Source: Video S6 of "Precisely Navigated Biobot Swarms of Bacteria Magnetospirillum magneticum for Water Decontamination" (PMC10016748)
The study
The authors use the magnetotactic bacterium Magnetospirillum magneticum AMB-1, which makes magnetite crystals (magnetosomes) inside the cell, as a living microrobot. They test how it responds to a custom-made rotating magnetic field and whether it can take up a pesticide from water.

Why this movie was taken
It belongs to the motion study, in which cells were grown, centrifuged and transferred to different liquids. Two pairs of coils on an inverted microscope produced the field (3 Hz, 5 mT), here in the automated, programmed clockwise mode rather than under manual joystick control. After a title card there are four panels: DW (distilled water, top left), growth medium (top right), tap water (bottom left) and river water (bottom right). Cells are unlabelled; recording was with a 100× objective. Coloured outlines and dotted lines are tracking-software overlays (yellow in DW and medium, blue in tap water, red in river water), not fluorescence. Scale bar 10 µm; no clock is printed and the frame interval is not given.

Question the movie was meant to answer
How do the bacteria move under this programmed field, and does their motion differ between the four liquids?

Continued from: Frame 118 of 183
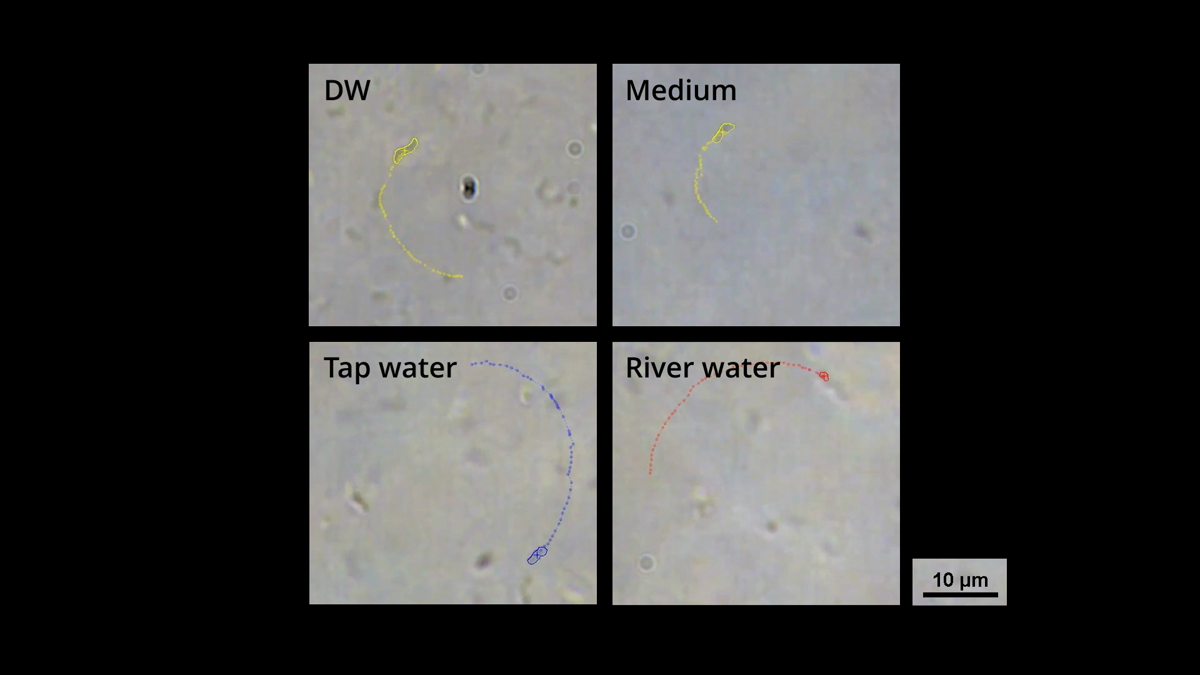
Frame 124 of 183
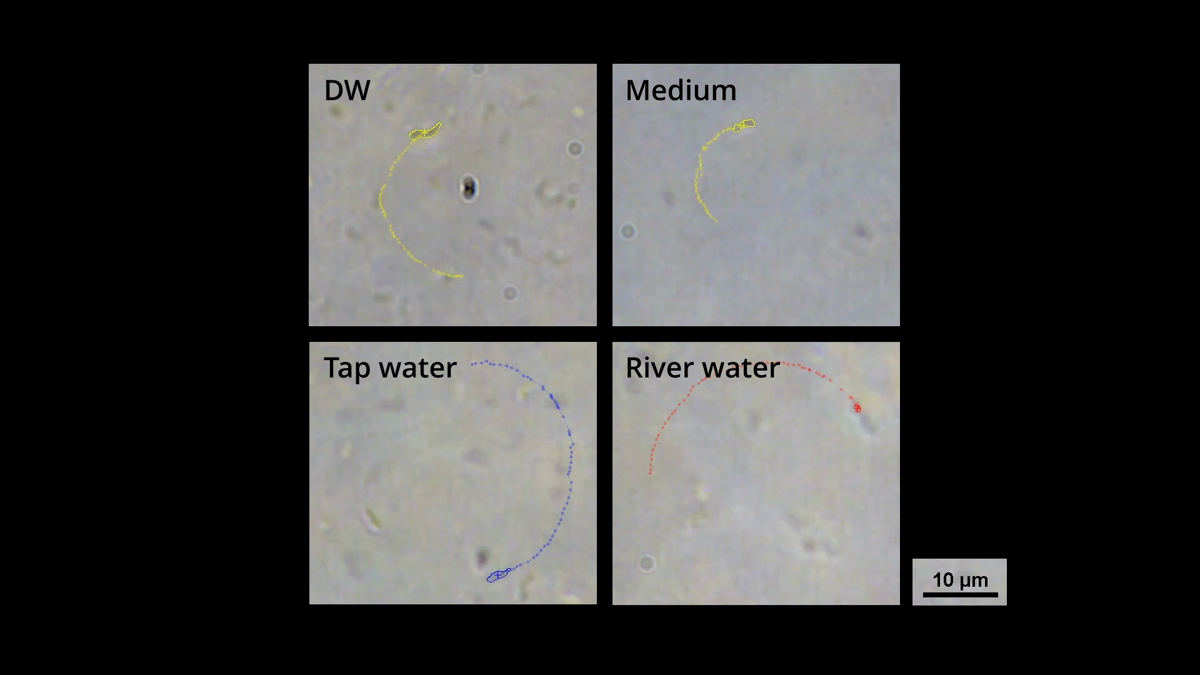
The bacteria keep thrusting forward under steady clockwise steering, and the medium cell turns as fast as the rest. All four swing by roughly 20°, while the medium and distilled-water cells advance just over 3 µm and the tap- and river-water cells about 6 µm. This strengthens the idea that the field sets the turning rate and flagellar thrust sets the circle's size.

The river-water outline still marks only the trailing end, yet it keeps pace with the elongated body ahead, so the cell has not stalled.

Not everything follows this turn. In distilled water, an untracked bright body travels about 4 µm, nearly at right angles to the tracked cell, then fades, probably leaving focus. In river water the bright compact body goes on almost straight at about the tracked cell's speed, and the elongated tap-water body also holds its line. If these are bacteria, they may be weakly magnetic, so four chosen cells overstate how uniformly the population is controlled.

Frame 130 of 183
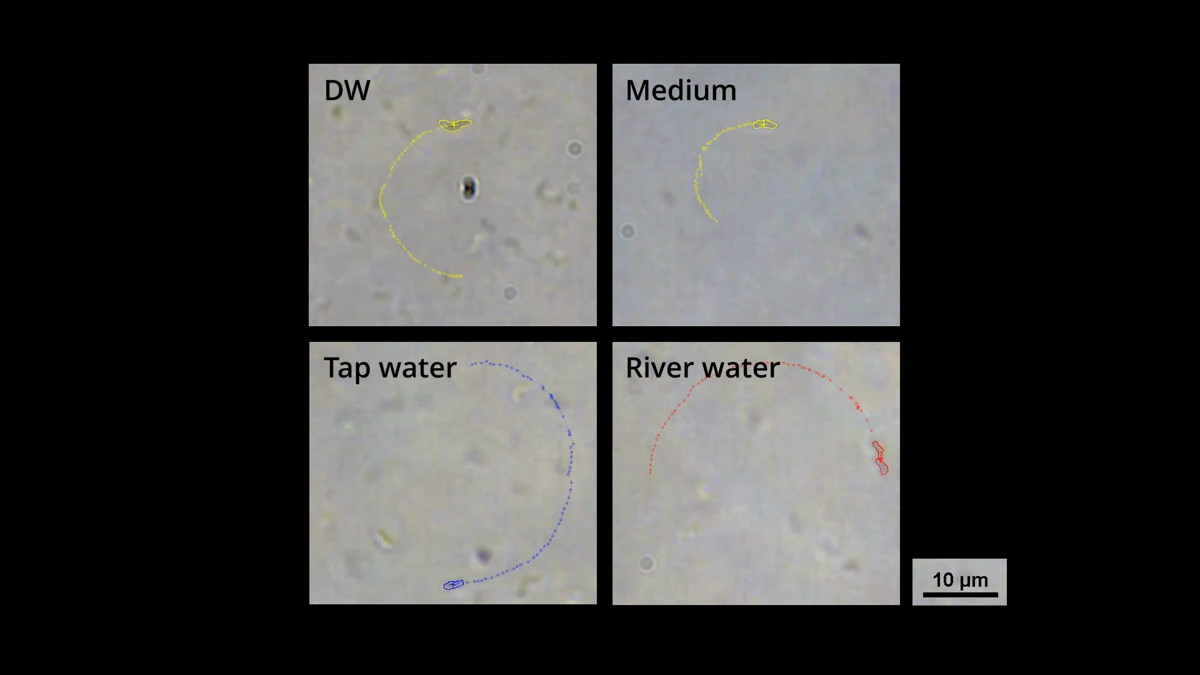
The bacteria have now been steered through about half a circle in three liquids, with flagellar thrust and clockwise turning still coupled. Since tracking began, the distilled-water, tap-water and river-water cells have swung roughly 175 to 185°, and the medium cell about 140°. They now advance about 4, 6, 7 and 3 µm respectively, yet each turns by roughly 20 to 30°, the river-water value being inflated by its outline. The fuller arcs give radii near 10, 15, 15 and 8 to 9 µm, so circle size scales with advance, as a shared field-set turning rate predicts.

The river-water cell's apparent sprint is partly a tracking effect: the outline jumps from its tail to its front, then regains the whole body. That return supports a change of focus or tilt earlier, not a stall.

In tap water, the untracked elongated body moves about 3 µm in a very different direction. From other work, AMB-1 can swim either way along a field line (PMC3861366), but this body's axis also differs and has barely turned while the tracked cell's turned by more than 90°, so neither opposite swimming nor a constant magnetic lag explains it. A weak or missing magnetosome chain probably would.

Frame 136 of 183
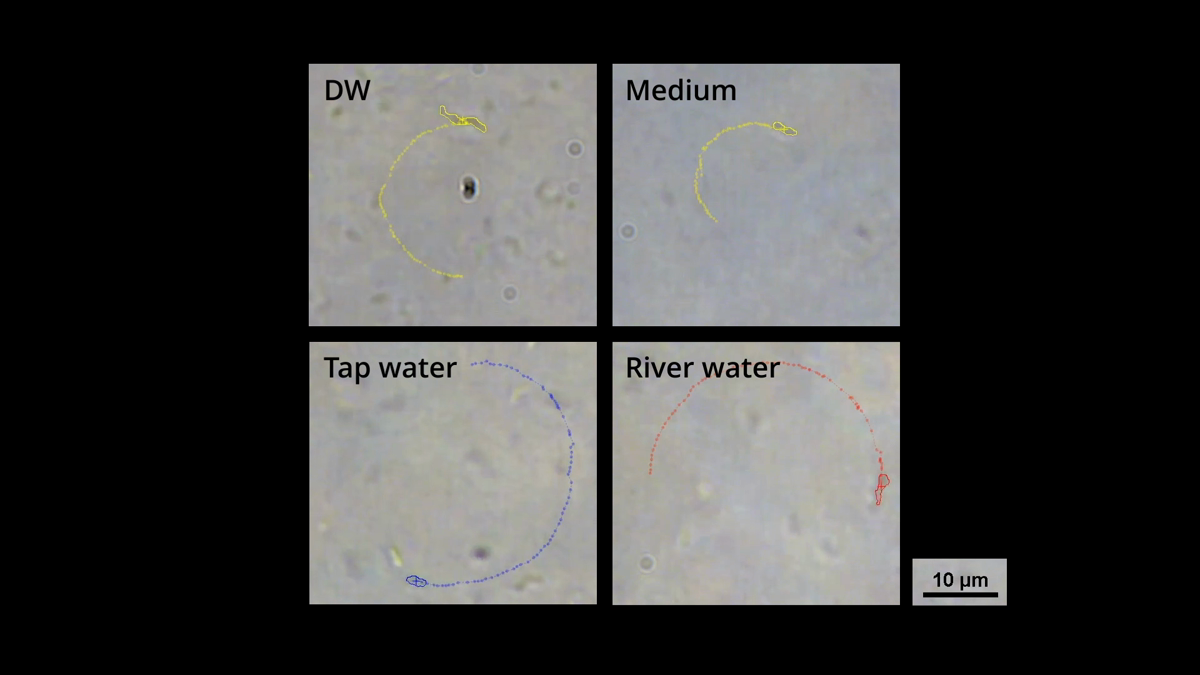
The untracked elongated body in tap water advances nearly 3 µm roughly along its own axis and now tilts steeper, clockwise by some 15 to 20°. It clearly swims, which rules out a drifting particle. It held nearly one heading for about 35 frames before this, while the tracked cell turned through more than 120°, so a single small swing does not show that it is steered; it may be wobble or the start of a tilt out of the focal plane.

The tracked cells keep swimming without reversal, advancing about 5 µm in tap water, 3.5 in river water and nearly 3 in medium, each with a roughly 15 to 20° turn. The river-water cell's smaller advance is too affected by outline changes to establish slowing. In distilled water, the front moves about 2 µm, but the outline lengthens backward off the track, probably taking in trailing contrast, not a growing cell.

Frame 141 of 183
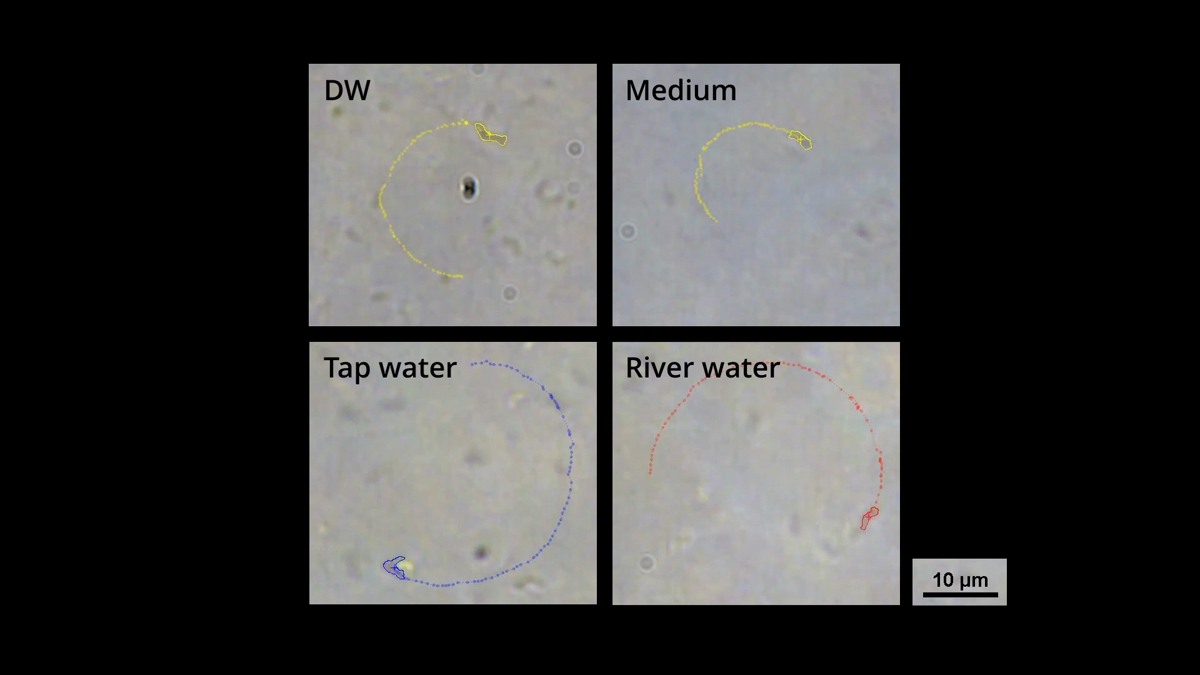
Steered swimming now carries three cells past half a circle: since tracking began, the distilled-, tap- and river-water cells have swung roughly 205 to 210°, the medium cell about 175°. The distilled-water, medium and river-water cells advance about 3, 2.5 and 4 µm while each turns roughly 15 to 20° clockwise, without a visible reversal. The distilled-water outline has dropped its trailing extension, so that lengthening was indeed not growth.

In tap water, the untracked body moves about 2 µm into the tracked cell's path, and the outline becomes a C wrapped around it. The software is probably merging the edges of two bacteria, so that cell's apparent 3 µm advance and sharp bend cannot be read as slowing or turning. The images do not show whether the cells touch or pass at different depths.

The untracked body meanwhile shortens from a rod to a compact bright patch. A rod shrinking this way is probably tipping toward the viewing axis, so its earlier steepening looks like a tilt out of the focal plane and not the shared clockwise turn.

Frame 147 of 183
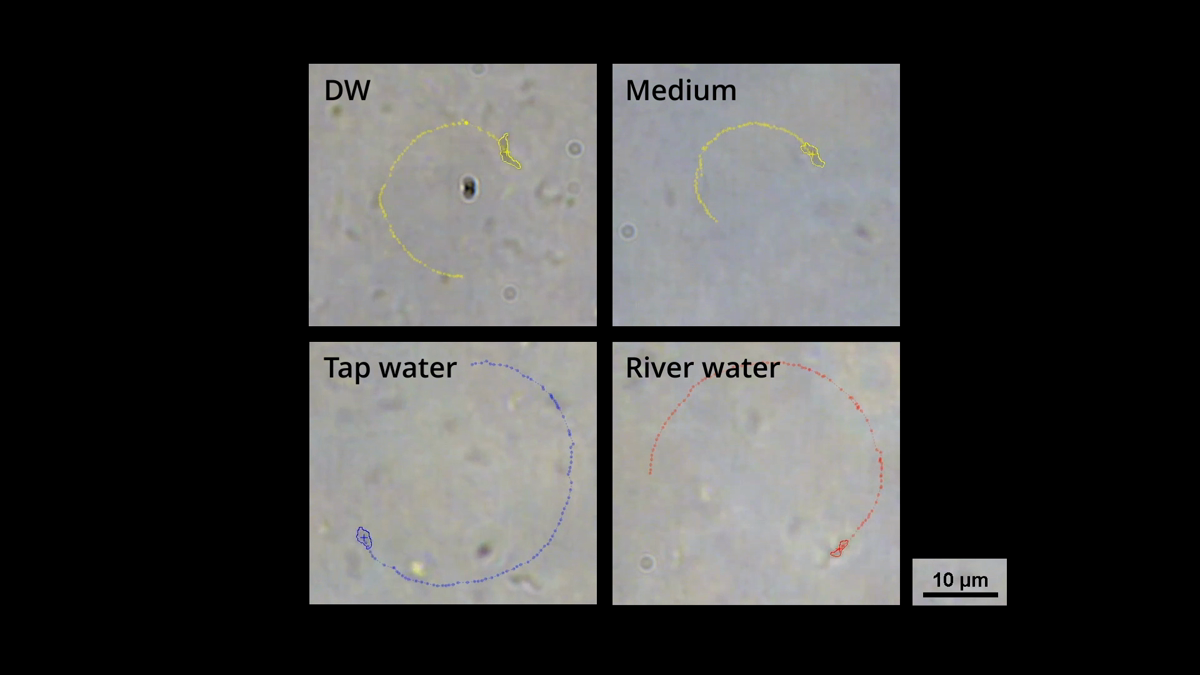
The bacteria keep swimming through the steered turn, and the tap-water cell comes through its close encounter undeflected. Its outline separates from the untracked body at once, confirming that the C shape was a merged contour, and the cell continues along the same arc of about 15 µm radius. The other body hardly moves within the plane and is now a compact bright spot, as a rod seen end-on would be. The two therefore did not stay attached, though a brief contact or a pass at different depths cannot be told apart; a nudge during contact might have helped to tip it.

The tap-water and river-water cells advance nearly 6 µm, the distilled-water cell about 3.5 and the medium cell about 2.5. Since tracking began, the first three have swung roughly 230° and the medium cell about 190°. The distilled-water outline tilts more sharply than its path bends, probably body wobble or a changing contour. Unequal advance with sustained turning still fits flagellar thrust setting circle size.

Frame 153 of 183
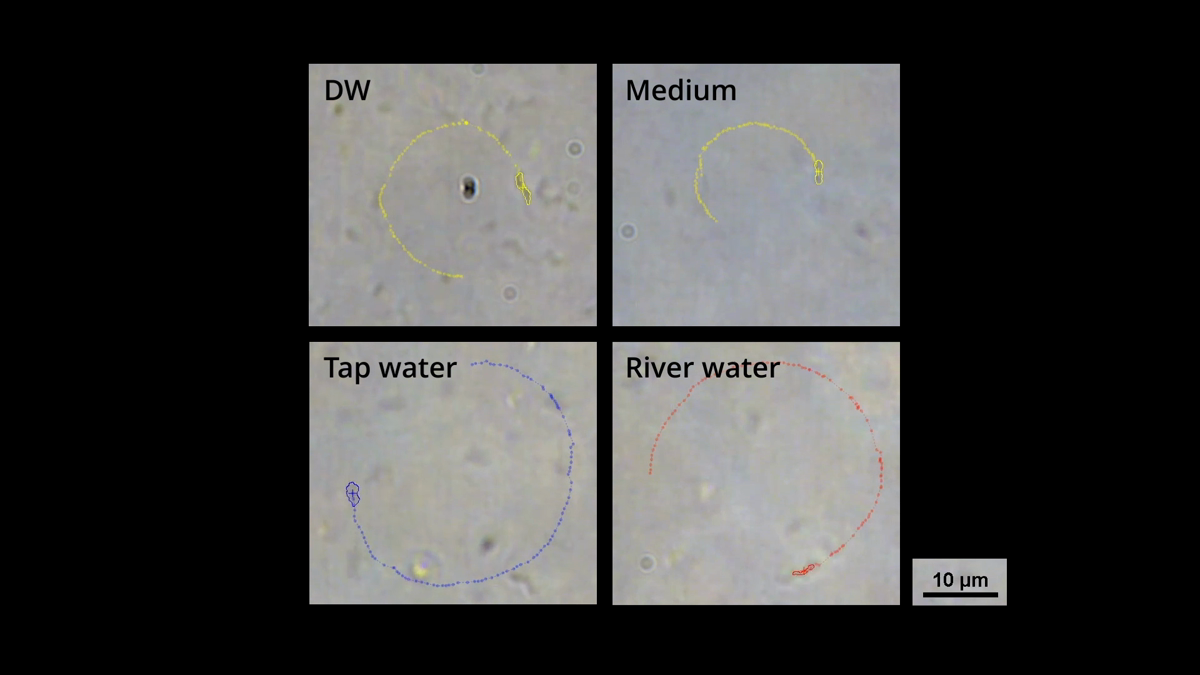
The bacteria approach three-quarters of a circle with thrust and clockwise turning still coupled. Since tracking began, the distilled-, tap- and river-water cells have swung about 250 to 265° and the medium cell about 210°. The tap- and river-water cells advance about 6 µm, the distilled-water cell 5 and the medium cell 2.5, and each path bends by about 20 to 30°, without a clear stop or reversal.

The rounder arcs confirm radii near 15 µm in tap and river water, 10 µm in distilled water and 8 µm in medium. At a plausible 30 µm/s, a 15 µm circle would take about 3 s, roughly ten times longer than one 3 Hz cycle. Slippage should depend on each cell's magnetic moment and drag, so similar turning in cells of different length fits a slowly programmed field direction better.

Specks inside and outside the paths stay almost still, arguing against a swirling flow. The untracked tap-water body gains diffraction rings while staying in place, so it is probably end-on and leaving focus, not simply stalled. In distilled water a small dim body curves counterclockwise, against the tracked cell, and a bright rod swims nearly straight across its path; neither seems to follow the shared turn.

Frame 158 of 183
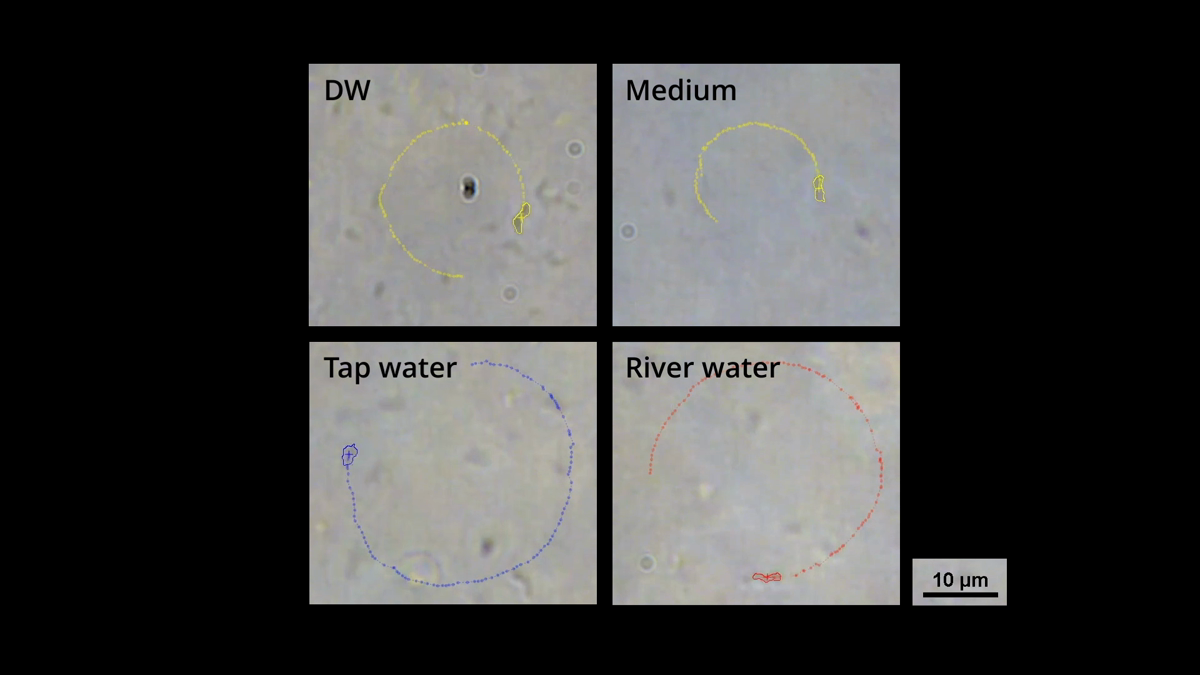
The bacteria have now been steered through about three-quarters of a circle in distilled, tap and river water, and about 225° in medium, with flagellar thrust still pushing them forward and no reversal. The tap-water and river-water cells advance about 5 µm each, the distilled-water cell about 4 and the medium cell about 2. The distilled-water outline flips its tilt back and forth while its path stays smooth. This is probably a helical body rolling as it swims, or contour error, rather than extra steering.

The tap- and river-water loops are almost as wide as they are tall, about 30 µm, so thrust and turning rate have stayed nearly balanced with little net drift. The river-water outline again shrinks to a spot before recovering the whole body, so its uneven steps are not bursts of swimming.

The untracked tap-water body fades into widening diffraction rings, so it has left the focal plane. In distilled water the bright rod covers about 5 µm along its own axis on a nearly fixed heading, faster than the tracked cell, while the small dim body keeps curving the opposite way. Swimming is therefore more widespread than steering.

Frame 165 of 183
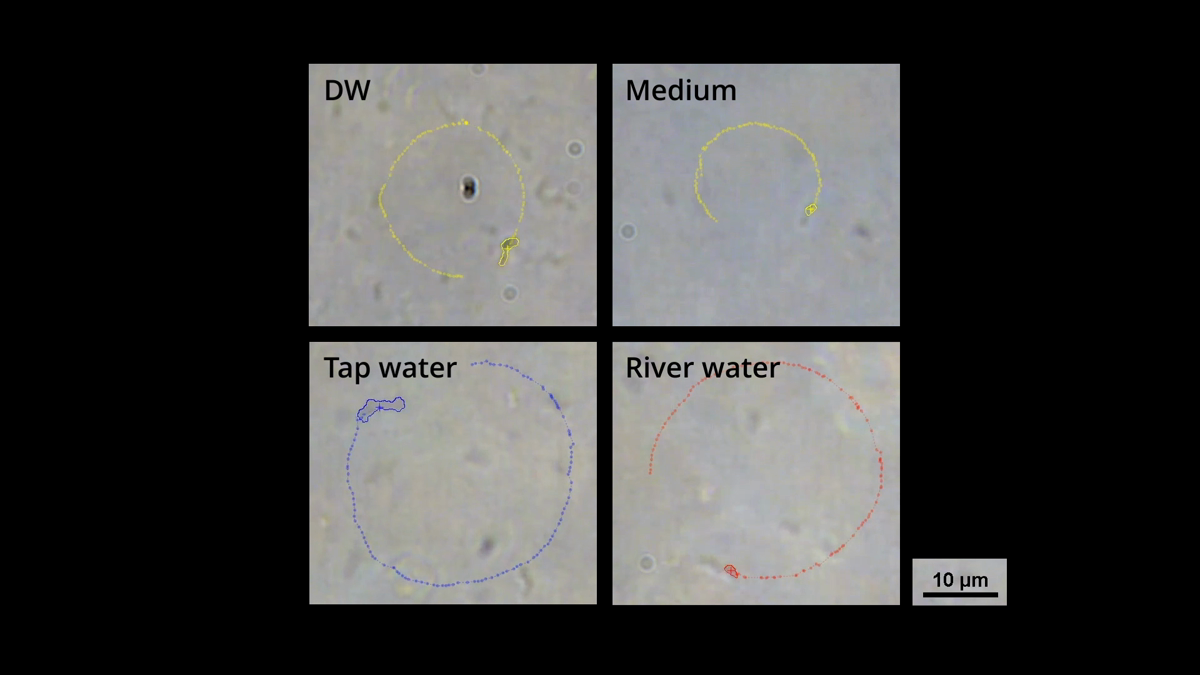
The bacteria are closing their circles, with flagellar thrust and clockwise steering still working together and no reversal. The distilled-water, medium and river-water cells advance about 5, 3 and 5 µm. Since tracking began, they have swung roughly 315°, 250° and 290°, so the medium cell remains behind. The distilled-water cell is now only about 7 µm from where its track began and is heading back toward it. This supports steady propulsion and turning with little net drift, though a closed loop alone would not separate magnetic steering from circling near glass.

The tap-water cell climbs nearly 6 µm along a smooth clockwise arc, reaching about 295 to 300°. Its outline then stretches abruptly to some 7 µm and bends sharply inward in a single frame. The contour has probably taken in more of the body or nearby contrast, so this is not yet evidence of a sudden turn or sprint. The medium and river-water outlines shrink again, probably from changing contrast, tilt or focus, while both cells keep moving.

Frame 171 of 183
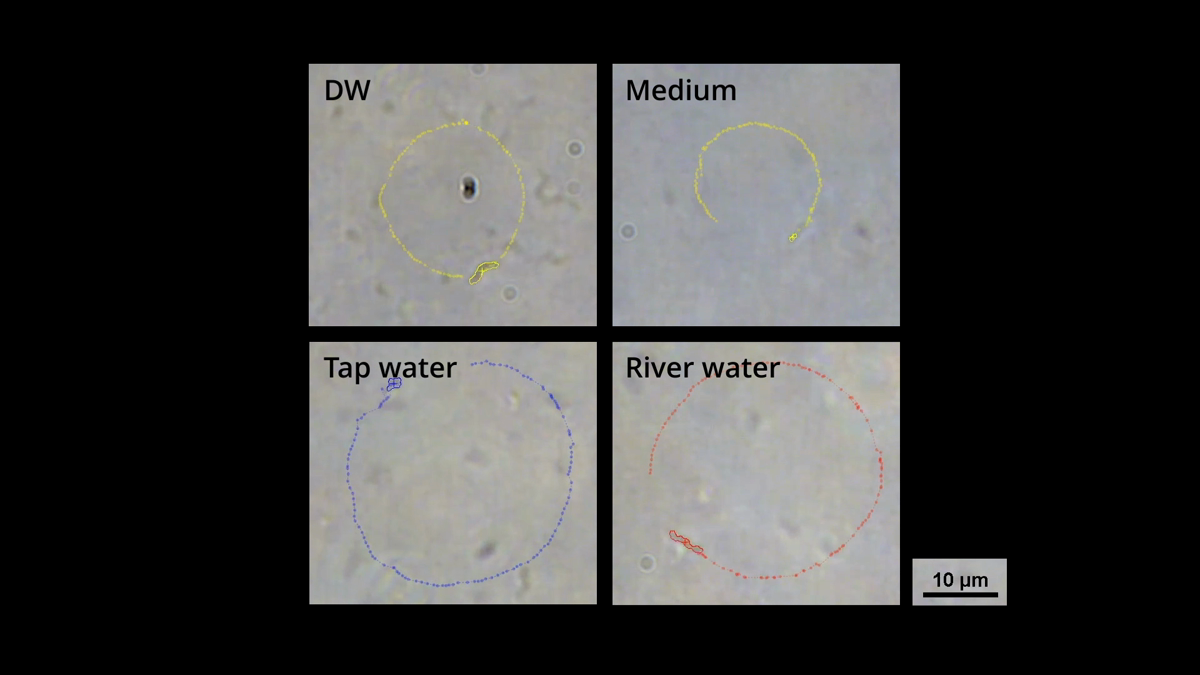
The bacteria are bringing their circles almost to completion, with flagellar thrust and the clockwise turn still coupled and no reversal. The distilled-water cell advances about 3 to 4 µm, and its front is now within 2 µm of where its track began. The cells have swung roughly 335° in distilled water, 320° in tap and river water and 275° in medium.

The tap-water outline briefly held two lobes, one staying put while the other moved on, then let go. The cell now lies back on its earlier arc of about 15 µm radius. The inward kink in its track was therefore probably a merge with stationary contrast, and not a turn.

The river-water body lies lengthwise along its curve, as expected if flagella push along the axis that the field turns. Its apparent 7 µm advance and the medium cell's 4 µm are inflated or blurred by outlines that shrink and regrow, so neither shows faster swimming.

